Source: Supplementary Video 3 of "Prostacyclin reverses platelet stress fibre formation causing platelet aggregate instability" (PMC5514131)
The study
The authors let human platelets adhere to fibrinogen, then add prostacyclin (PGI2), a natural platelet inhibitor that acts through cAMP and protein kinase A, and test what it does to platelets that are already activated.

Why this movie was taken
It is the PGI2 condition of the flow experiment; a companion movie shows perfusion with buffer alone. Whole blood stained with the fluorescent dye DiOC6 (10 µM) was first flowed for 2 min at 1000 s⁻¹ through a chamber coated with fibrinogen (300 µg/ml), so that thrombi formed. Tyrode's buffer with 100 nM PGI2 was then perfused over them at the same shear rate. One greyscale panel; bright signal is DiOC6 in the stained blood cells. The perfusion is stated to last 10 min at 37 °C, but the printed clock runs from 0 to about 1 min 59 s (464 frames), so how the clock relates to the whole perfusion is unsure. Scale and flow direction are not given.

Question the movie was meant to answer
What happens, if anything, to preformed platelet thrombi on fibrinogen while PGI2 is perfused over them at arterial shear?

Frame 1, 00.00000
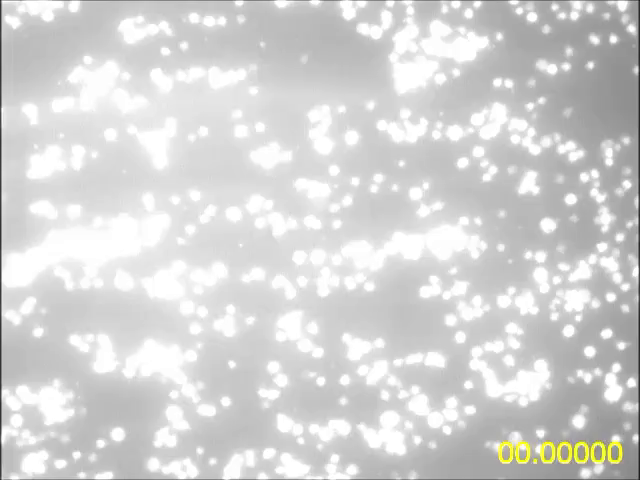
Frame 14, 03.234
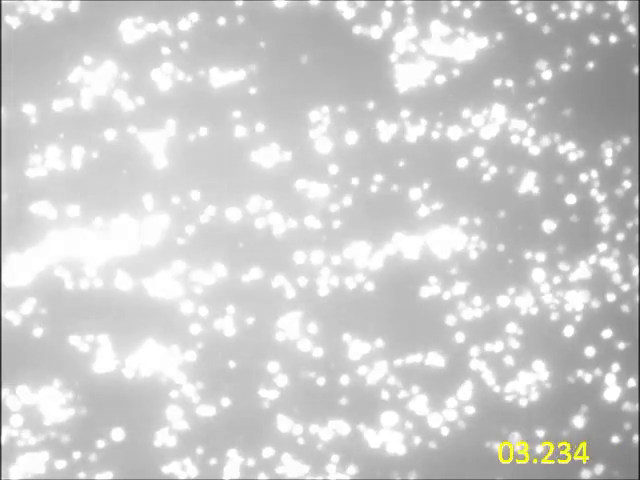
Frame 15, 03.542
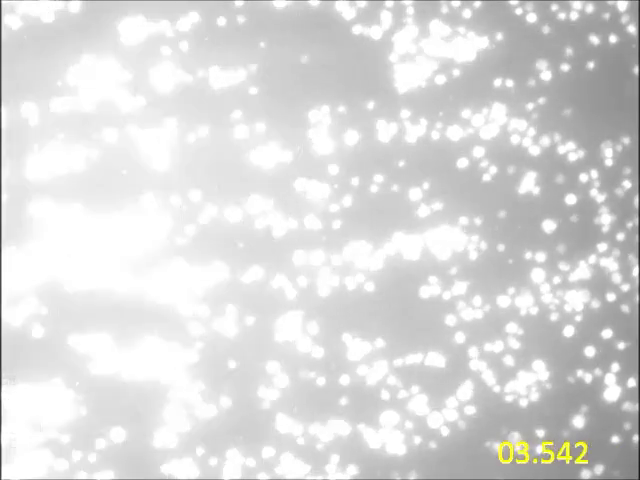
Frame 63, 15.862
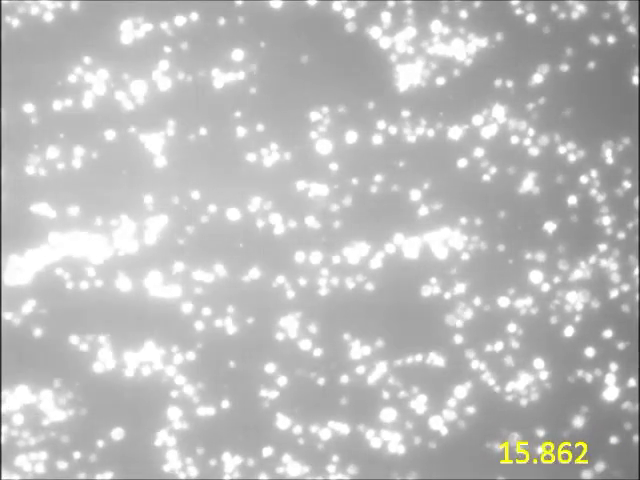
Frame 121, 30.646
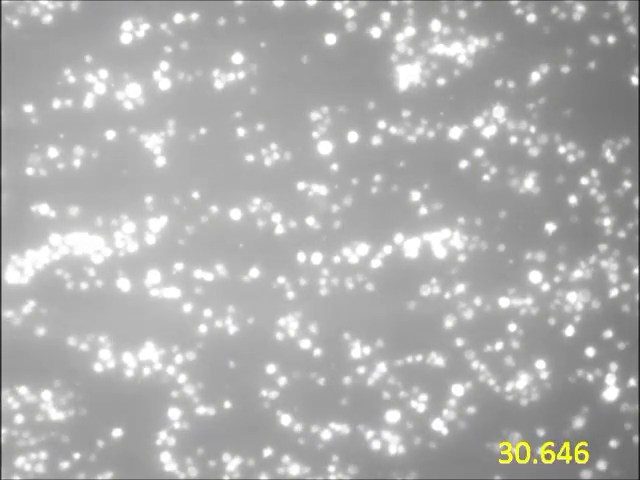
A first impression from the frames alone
Preformed thrombi shed pieces within 1.5 clock seconds, exposing a surface layer that then stays. Frames: the hooked thrombus is thick at frame 1. By frame 14 its outer arm is gone, and a row of single platelets is left that can be followed to the end. A second fragment leaves the left-edge cluster as an embolus. Bodies changing place cannot be explained by fading. Established: blood is more viscous than Tyrode's buffer, so at the same shear rate the wall stress should fall once buffer replaces blood. Inference: loss at equal or lower stress than the thrombi formed under would point to weakened platelet–platelet bridges, a switch transient or very loose packing. Surface-bound platelets are held better than overlying ones. The matched buffer movie was reported to show no such fragment loss.

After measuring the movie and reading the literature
Early clot-piece loss, one piece caught again
In the first 1.5 clock seconds of the single prostacyclin recording, two bodies wash away and a third breaks off but is caught by the next clump; the one buffer recording shows none of this at its start, while bodies also come loose in the one recording of blood alone, so the cause is open.

What the data cannot settle comes first. There is one PGI2 movie, no mark for drug arrival, and no flow or pressure record, so the cause of the early losses is untested.

Small platelet aggregates had formed on fibrinogen from flowing blood before buffer with PGI2 was perfused. The first reader saw two pieces leave within about 1.5 clock seconds. One of the two is right. At the left edge a cluster stays whole for five frames, then a streaked body leaves it and passes out of view: an embolus. In the hooked thrombus the bend breaks between frames 3 and 5 and a row of single platelets is exposed, but the freed piece swings about 25 px left, docks on the next cluster, and a bright body remains there to the last frame. A third body, not named by the reader, leaves the bottom edge by frame 3. The tally is two losses and one recapture, plus one small shift. Saturation hides how many platelets each piece held, and glare accounts for the detector's calls at frames 14-15.

The buffer movie is quiet: no loss in 14 frames. I tested whether this is only because it is less saturated. Brightened to the same saturation it still gives none, while 19 of 20 artificial removals are found. This contrast favours the authors' claim.

The blood-only movie pulls the other way, but less strongly than I first wrote. Of eight late events inspected, about three bodies leave, three shift or merge nearby and two are brief visitors; none is a clear multi-platelet embolus. So single bodies do come loose and shift without PGI2, yet the early PGI2 rate is about five times higher, on few events in a window chosen for being busy. A disturbance at the switch or the drug itself could supply that excess, and I keep both at 0.25 beside ordinary remodelling at 0.45.

The surface layer stays only roughly: 14 of 19 spots near the hook keep their place from frame 100 to 420, and across the field fewer do so than in buffer (72.5 against 89.2%). The reader's viscosity argument is sound at equal shear rate, but stress was not measured.

The paper already names embolisation and plots end-point coverage; I found no timing or recapture there. Outer loss with a surviving base is known for other perfused inhibitors. What remains is a timing detail in one recording and one recaptured piece, which is of low interest.

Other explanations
(a) PGI2/PKA weakening of platelet-platelet contacts, 0.25. For: buffer quiet in 1 of 1 movie; fewer spots hold position in the PGI2 movie (72.5 against 89.2%); the authors measure lower coverage after 10 min PGI2, n=3. Against: movement is under way by frame 2; single bodies come off without PGI2; one field per condition; drug arrival unknown.
(b) Hydraulic transient, bubble or other disturbance at the switch, 0.25. For: early excess over late Video 1; bright veil at frames 15-20. Against: the veil follows the losses; no log; none seen in the buffer movie, though its start relative to the switch is unknown.
(c) Other causes or artefact, 0.05. Fading, scaling or drift alone are excluded as bodies change place while neighbours do not.
Separate question, identity: the hook body may be a white cell, about 0.3. For: compact and among the brightest 2% of 457 spots. Against: sigma 3.4-3.8 px is near the typical 3.1, and it fades about as platelets do, frames 240-420 (135 to 97 against 36.9 to 26.2). No nuclear stain.

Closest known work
Nearest: PMC5514131 (opened in passages, source): same movie, embolisation already claimed. Left as new: only the timing in one recording and the recapture of one piece.
PMC5813033 (opened; overlapping authors): the NO donor GSNO perfused over collagen thrombi lowers height with area unchanged, discussed as shell disaggregation and embolisation; differs in drug, coating, 20 min scale.
PMC8745592 (opened): Syk, Src, or P2Y12 plus COX inhibitors perfused over preformed thrombi at 1000/s cause breakdown, towards a monolayer under Syk inhibition, from 2-3 min; vehicle minor. Differs in drug, surface, slower scale.
PMC8819951 (opened): DiOC6-stained white cells crawl among thrombi carrying platelets, at 100/s on collagen; bears on body identity.
PMC3880267 (opened): detachment of thrombi in a stenotic device at 500-10000/s; much larger thrombi.
PMC8619398 (abstract only): P2Y12 blocker dissolves preformed thrombi in vivo.

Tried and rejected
Fading, drift, repeated frames as the cause: rejected. Glare calls at frames 14-15: not counted. Lower saturation of the buffer movie as the reason for its quiet: tested by raising its brightness to 15% saturation; still 0 losses by frame 14 and 1 in 120 frames. Earlier statement that a piece is lost from a thrombus arm in Video 1 at frame 453: withdrawn; it was a short-lived visitor. Slower bleaching as a white-cell mark: not found. Early fits of the hook body: unusable, width at its bound from saturation. Raw event totals earlier in Video 1: not used, as growth and passing cells add calls. First computation on all three movies printed nothing, redone.

